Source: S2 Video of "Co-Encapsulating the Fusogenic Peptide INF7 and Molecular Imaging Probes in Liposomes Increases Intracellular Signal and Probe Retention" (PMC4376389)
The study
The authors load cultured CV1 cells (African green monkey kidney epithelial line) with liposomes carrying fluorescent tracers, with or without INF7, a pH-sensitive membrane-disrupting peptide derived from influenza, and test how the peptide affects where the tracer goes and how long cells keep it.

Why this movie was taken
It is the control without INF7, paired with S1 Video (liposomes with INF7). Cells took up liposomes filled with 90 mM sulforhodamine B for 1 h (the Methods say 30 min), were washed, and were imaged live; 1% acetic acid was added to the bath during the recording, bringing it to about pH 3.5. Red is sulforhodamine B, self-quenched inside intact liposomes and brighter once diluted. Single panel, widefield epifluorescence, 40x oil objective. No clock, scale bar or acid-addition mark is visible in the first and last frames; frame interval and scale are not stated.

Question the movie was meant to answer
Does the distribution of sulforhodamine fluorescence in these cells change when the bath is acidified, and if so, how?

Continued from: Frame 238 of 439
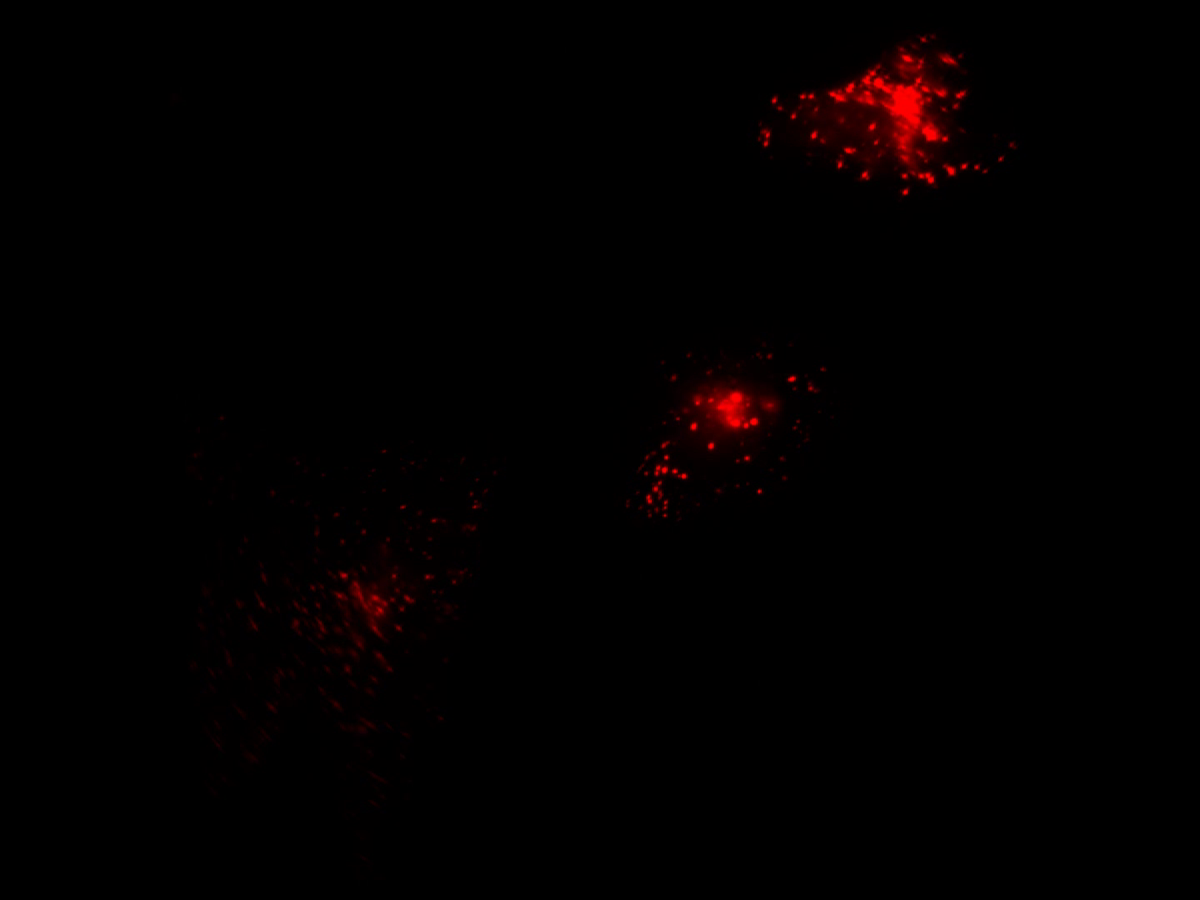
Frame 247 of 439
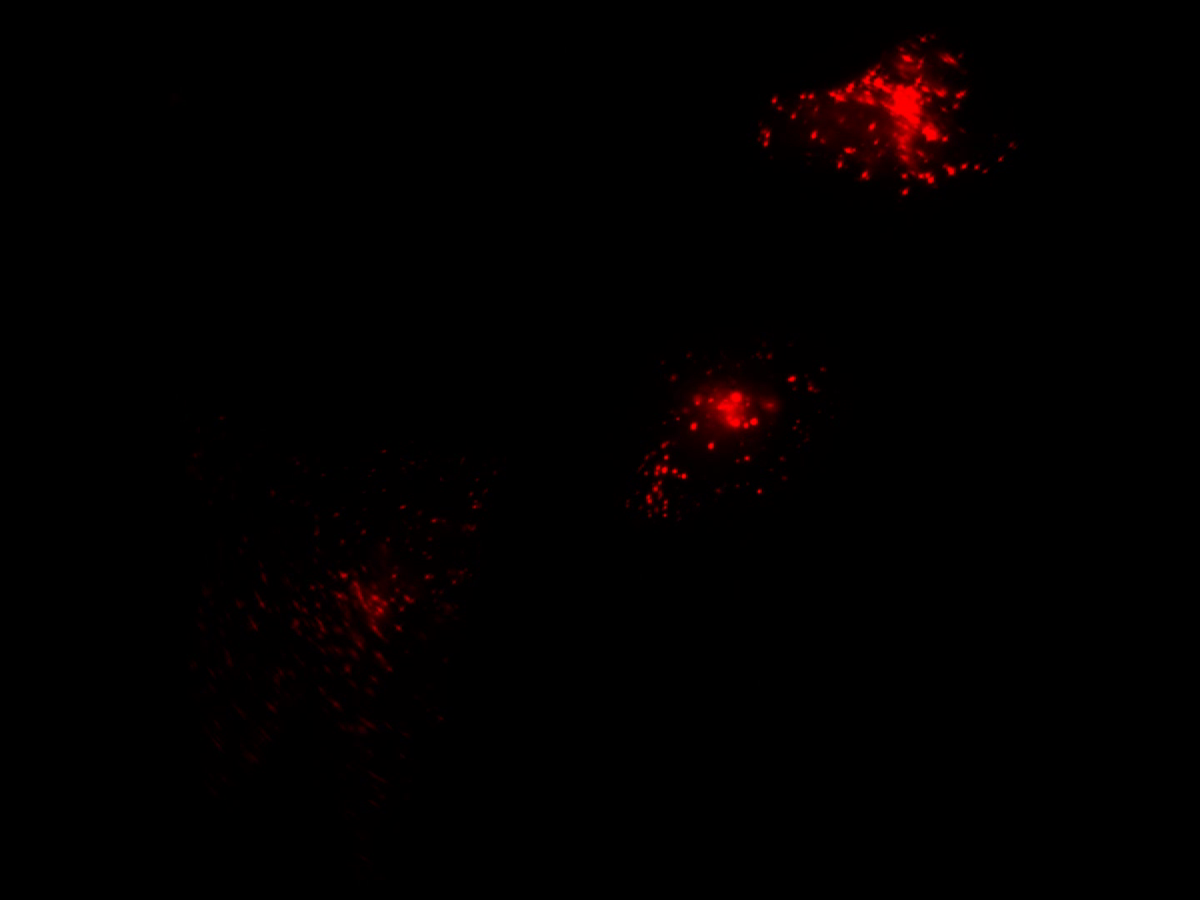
The CV1 cells show no visible change over this short interval: their endosomes and lysosomes stay fixed and still hold the sulforhodamine B. Every punctum I can match in the middle cell's peripheral group and the upper cell's outlying row keeps its place. The haze around the juxtanuclear clusters does not spread, and no compartment flashes brighter or empties, as sudden dequenching or rupture would predict.

The longer the stillness lasts, the less likely it is a chance pause, though the unknown frame timing still limits this. A stall this complete could also explain why lysosomes have not dispersed outward, since acetate-induced dispersal in other cells needs working motors and microtubules. At about 0.17 M, acetic acid may be doing more than lowering cytosolic pH, perhaps denaturing or partly fixing cytoplasmic proteins. If so, the cells may no longer be healthy, yet without INF7 most dye-bearing compartments still appear intact.

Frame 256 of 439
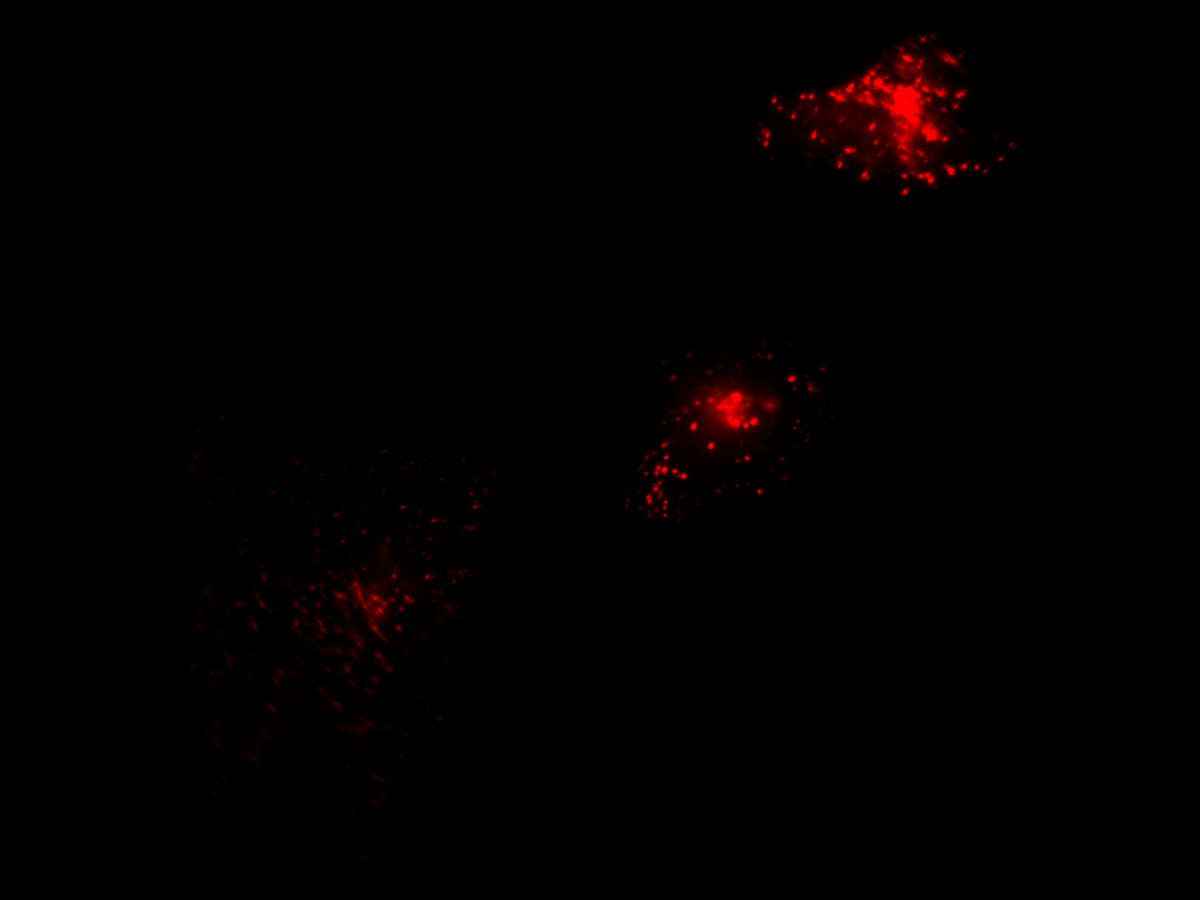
More CV1 endosomes or lysosomes lose their sulforhodamine B, one at a time, while most stay fixed and filled. In the middle cell, a round compartment at the edge of the juxtanuclear cluster disappears between one image and the next, leaving a small neighbouring punctum. In the dim lower cell, one of its brightest puncta, beside the cluster, empties in two successive steps. Their other neighbours keep position and brightness, so a general focus shift or photobleaching explains this poorly. With transport stalled, movement out of focus is also unlikely.

The middle cell's diffuse signal rises by about 3% in the same step that its compartment vanishes, while the other cells' does not. This fits dye escaping through a failed membrane and diluting into the cytosol, perhaps from acid and osmotic stress. No flash of dequenching was caught, but it could fall between images.

The peripheral groups and the upper cell's outlying row remain punctate. With the loss in the upper cell at frame 233, all three cells have now lost single compartments, so release without INF7 occurs but is sporadic.

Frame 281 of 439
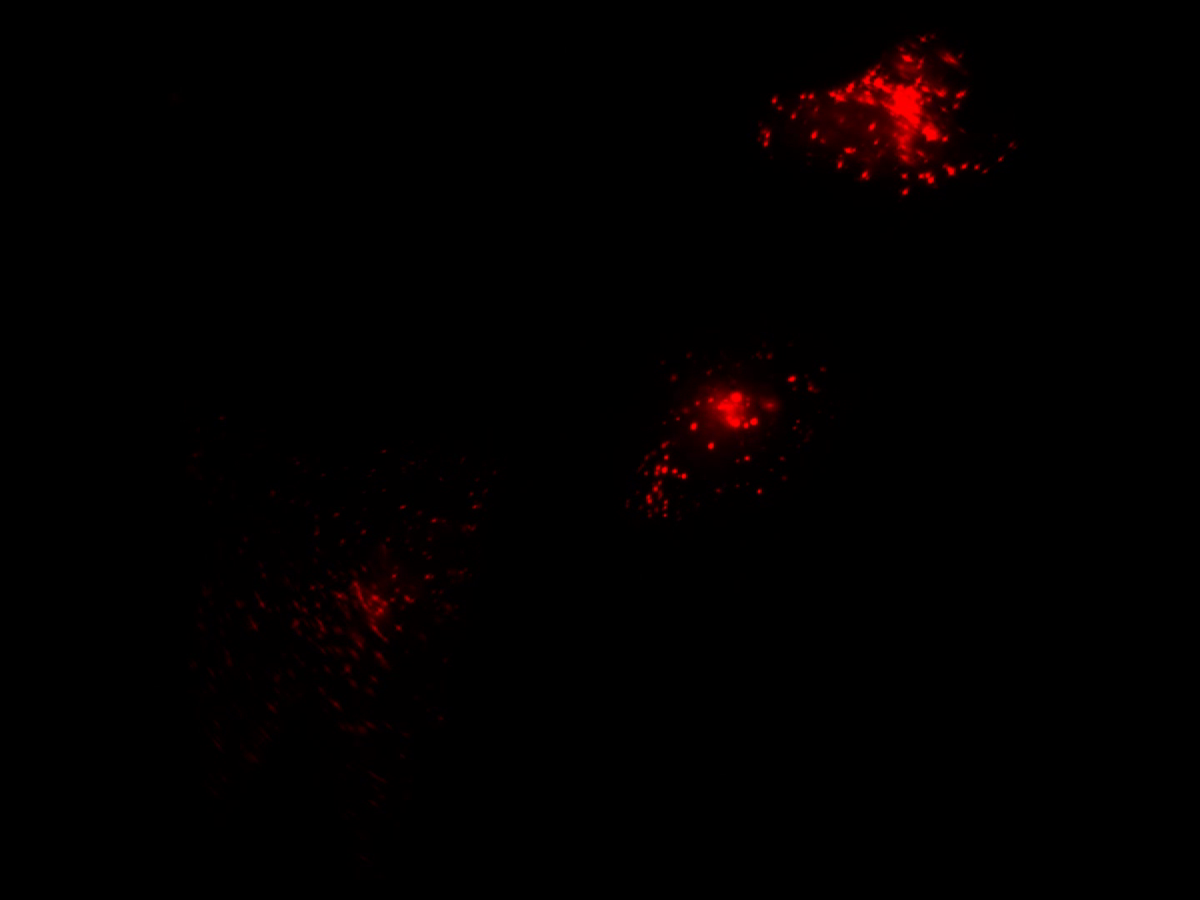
The CV1 cells keep nearly all their endosomes and lysosomes immobile and filled, but single compartments go on losing sulforhodamine B, most often in the dim lower cell. There, several puncta in and around the central group each lose most of their signal in one or two abrupt steps spread over the interval, while adjacent puncta keep theirs. In the upper cell, one punctum below the juxtanuclear cluster fades and then drops sharply. Abrupt, unsynchronised losses among fixed neighbours point to individual membrane failures rather than photobleaching or defocus, which would act gradually or on many puncta at once.

In the middle cell, the peripheral group and the compartments around the cluster hold, and the one that vanished does not return, so its loss is lasting. Diffuse signal rises slightly in the upper cell, as expected if a little dye accumulates in the cytosol; in the lower cell the amounts lost are probably too small to raise it clearly.

The failures remain a small minority and do not spread as a wave. Acid without INF7 therefore still arrests transport far more effectively than it releases dye.

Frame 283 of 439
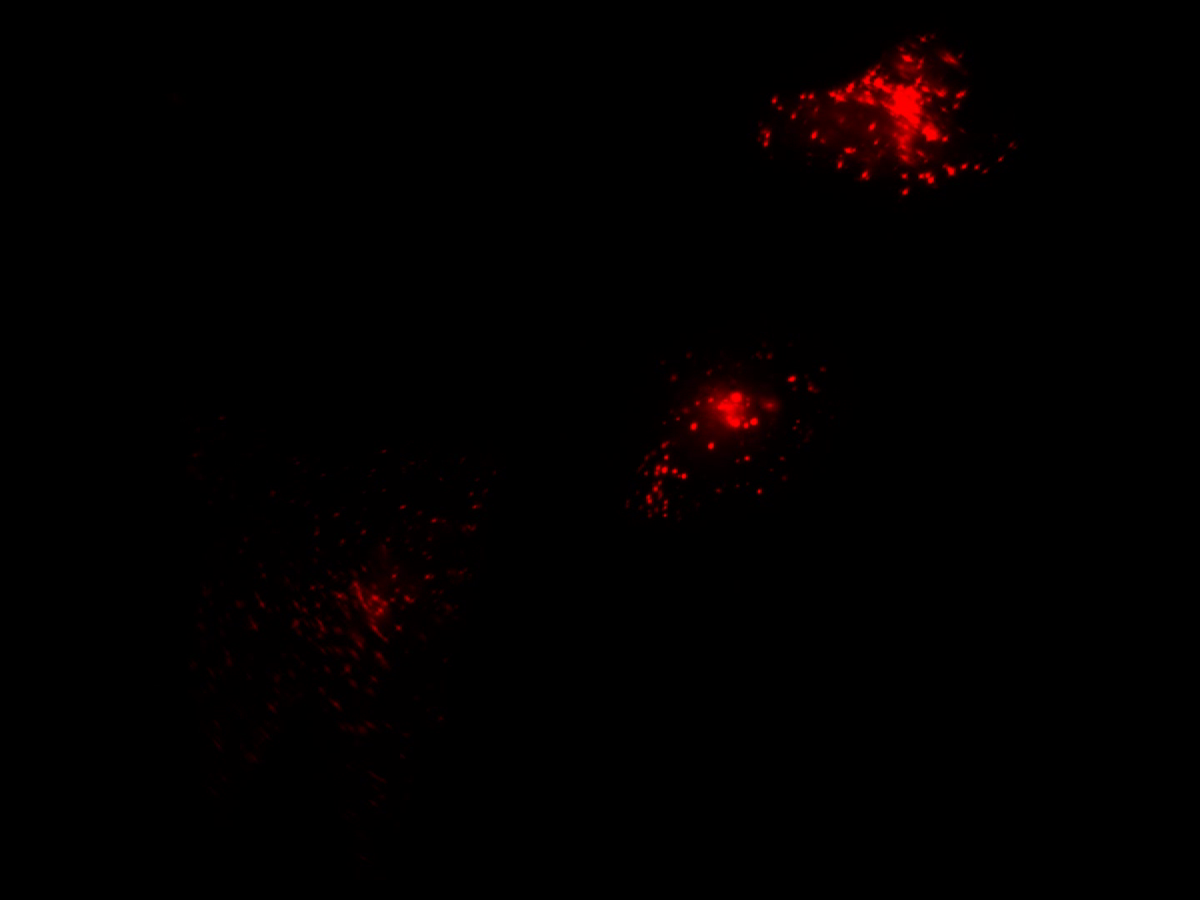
The CV1 cells show no visible change over these two frames: their endosomes and lysosomes stay in place and keep their sulforhodamine B. In the middle cell, the peripheral group, the compartments around the juxtanuclear cluster and the blurred spot beside it all match one for one, and the upper cell's outlying row is equally fixed. The haze around both clusters neither spreads nor brightens measurably, and none of the single-compartment losses seen over the previous interval falls here.

The interval is too short to exclude slow leakage, but no compartment is caught rupturing or brightening by dequenching. Any release without INF7 is therefore not a continuous, rapid process across the population of compartments; it comes as separate, occasional failures. The saturated clusters could still hide small changes, and the stillness only agrees with the transport arrest already inferred.

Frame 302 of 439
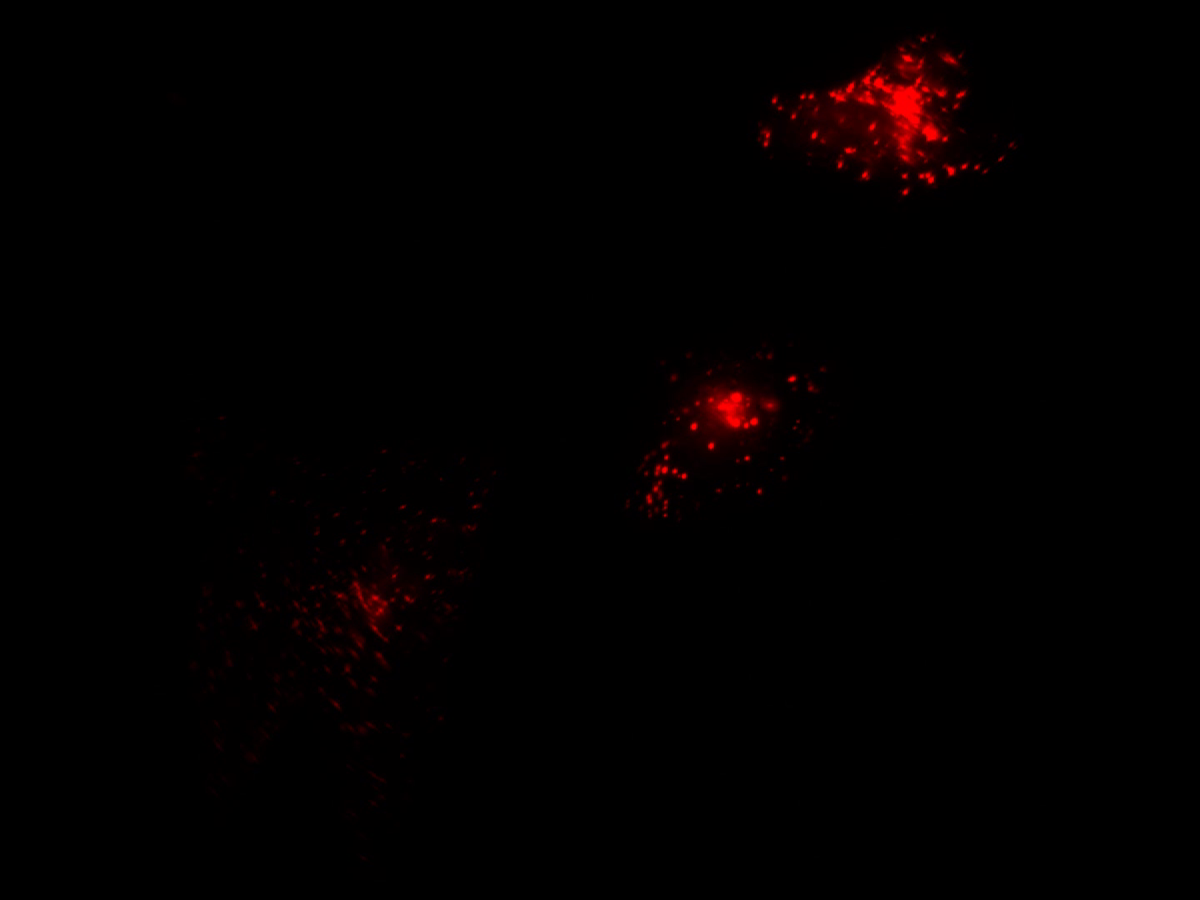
The CV1 cells still show no resumed transport and almost no new release: their endosomes and lysosomes stay locked in place with the sulforhodamine B inside. In the middle cell, the peripheral group, the compartments ringing the juxtanuclear cluster and the blurred spot beside it all match one for one, as does the upper cell's outlying row. This interval is several times longer than the one in which vesicles visibly moved before the "Acidify" card, so a lasting arrest is better supported than a chance pause, if frame timing is constant.

The haze around the clusters hardly builds further, so the earlier leakage seems to have been limited rather than the start of a progressive failure. In the dim lower cell, a couple of faint outlying puncta fade gradually towards background without a detectable rise in cytosolic signal, while the rest keep their brightness. Slow emptying of those two explains this better than photobleaching, which should dim all the puncta together, although a small local focus change would look the same.

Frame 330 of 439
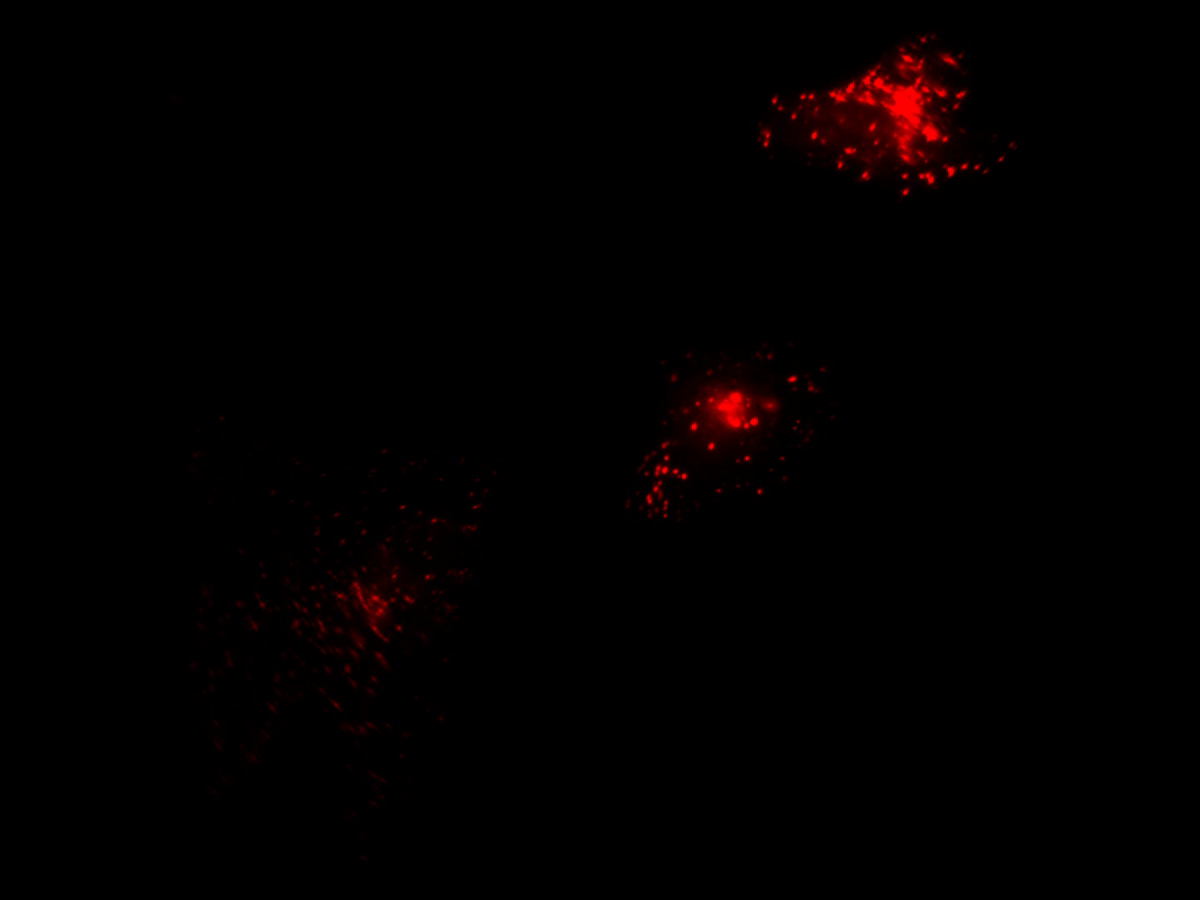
The CV1 cells remain arrested, and nearly all their endosomes and lysosomes still hold the sulforhodamine B. In the middle cell, the peripheral group, the compartments ringing the juxtanuclear cluster and the blurred spot beside it keep their places, as does the upper cell's outlying row.

One exception stands out: a small, sharp punctum in the middle cell, between the cluster and the peripheral group, disappears between one image and the next, while its neighbours do not change and nothing moves away from it. This again looks like the failure of a single compartment. It held too little dye to raise the cytosolic signal detectably, and no flash of dequenching was caught.

Otherwise the puncta neither dim as a group nor swell, and the haze does not grow, so photobleaching is slight over this interval. Saturation could hide modest changes in the brightest clusters.

Acid without INF7 still stops transport without large-scale dye escape. Retention this long argues against a merely delayed, general endosomal failure, but cannot show whether liposomes inside the remaining compartments are intact.

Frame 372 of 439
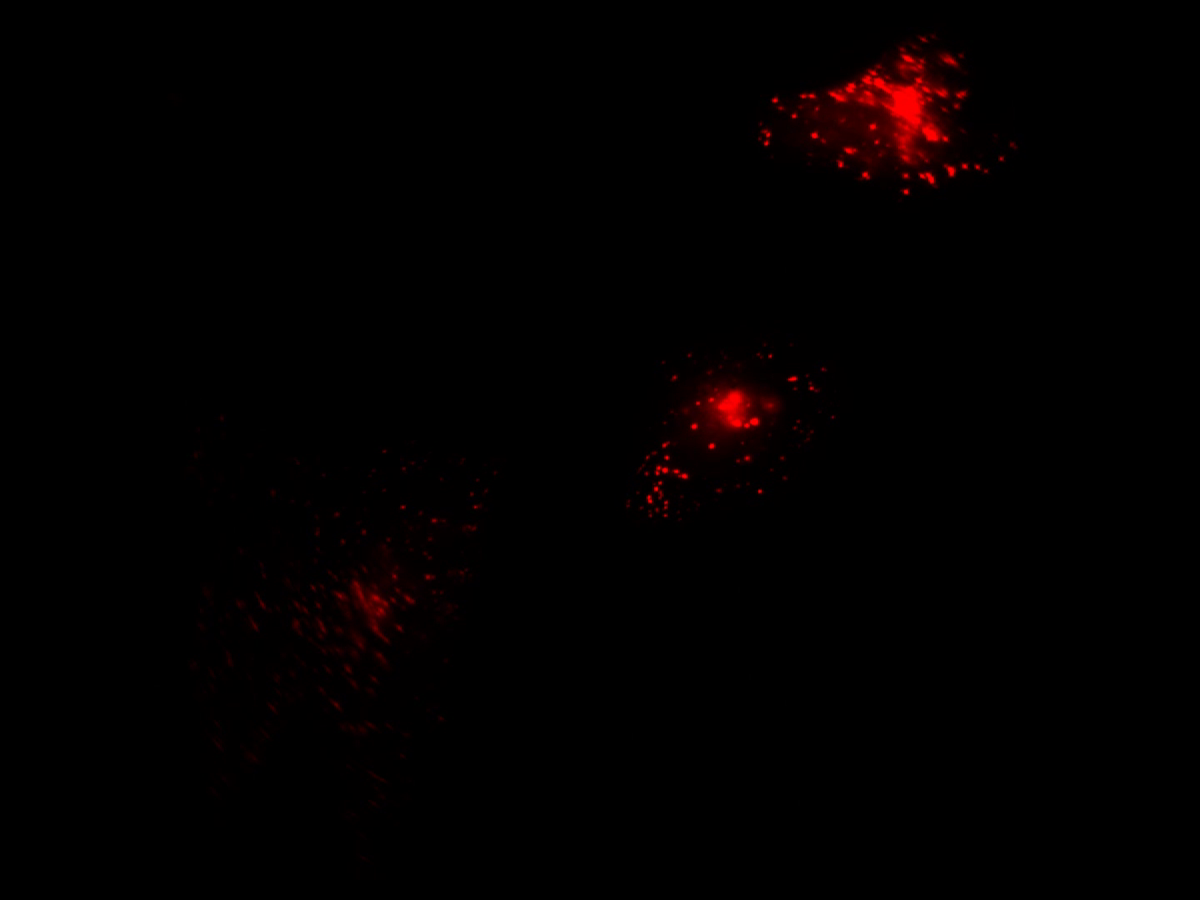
The CV1 cells still hold their endosomes and lysosomes in place with the sulforhodamine B inside. In the middle cell, the peripheral group and the compartments around the juxtanuclear cluster match one for one, as does the upper cell's outlying row. This extends the arrest without any resumed transport or outward dispersal.

Early in the interval, peripheral puncta become crisper, most clearly in the middle cell, while the centres of the upper and lower cells soften, all in one step that then persists. Dye release would not sharpen the periphery, so a small focus shift toward the thin, flat cell margins explains this better. Acid-induced swelling of the thicker cell centre could contribute, but would not by itself sharpen the margins.

This step also shows what defocus looks like: many puncta change together. The earlier losses removed single compartments among unchanged neighbours, and those compartments do not return in the new focal plane, so true emptying remains the better reading for them. The broad haze that rose soon after the card is less certain and could be partly defocus. No cell fills evenly with dye, so acid without INF7 still has not caused widespread endosomal escape.

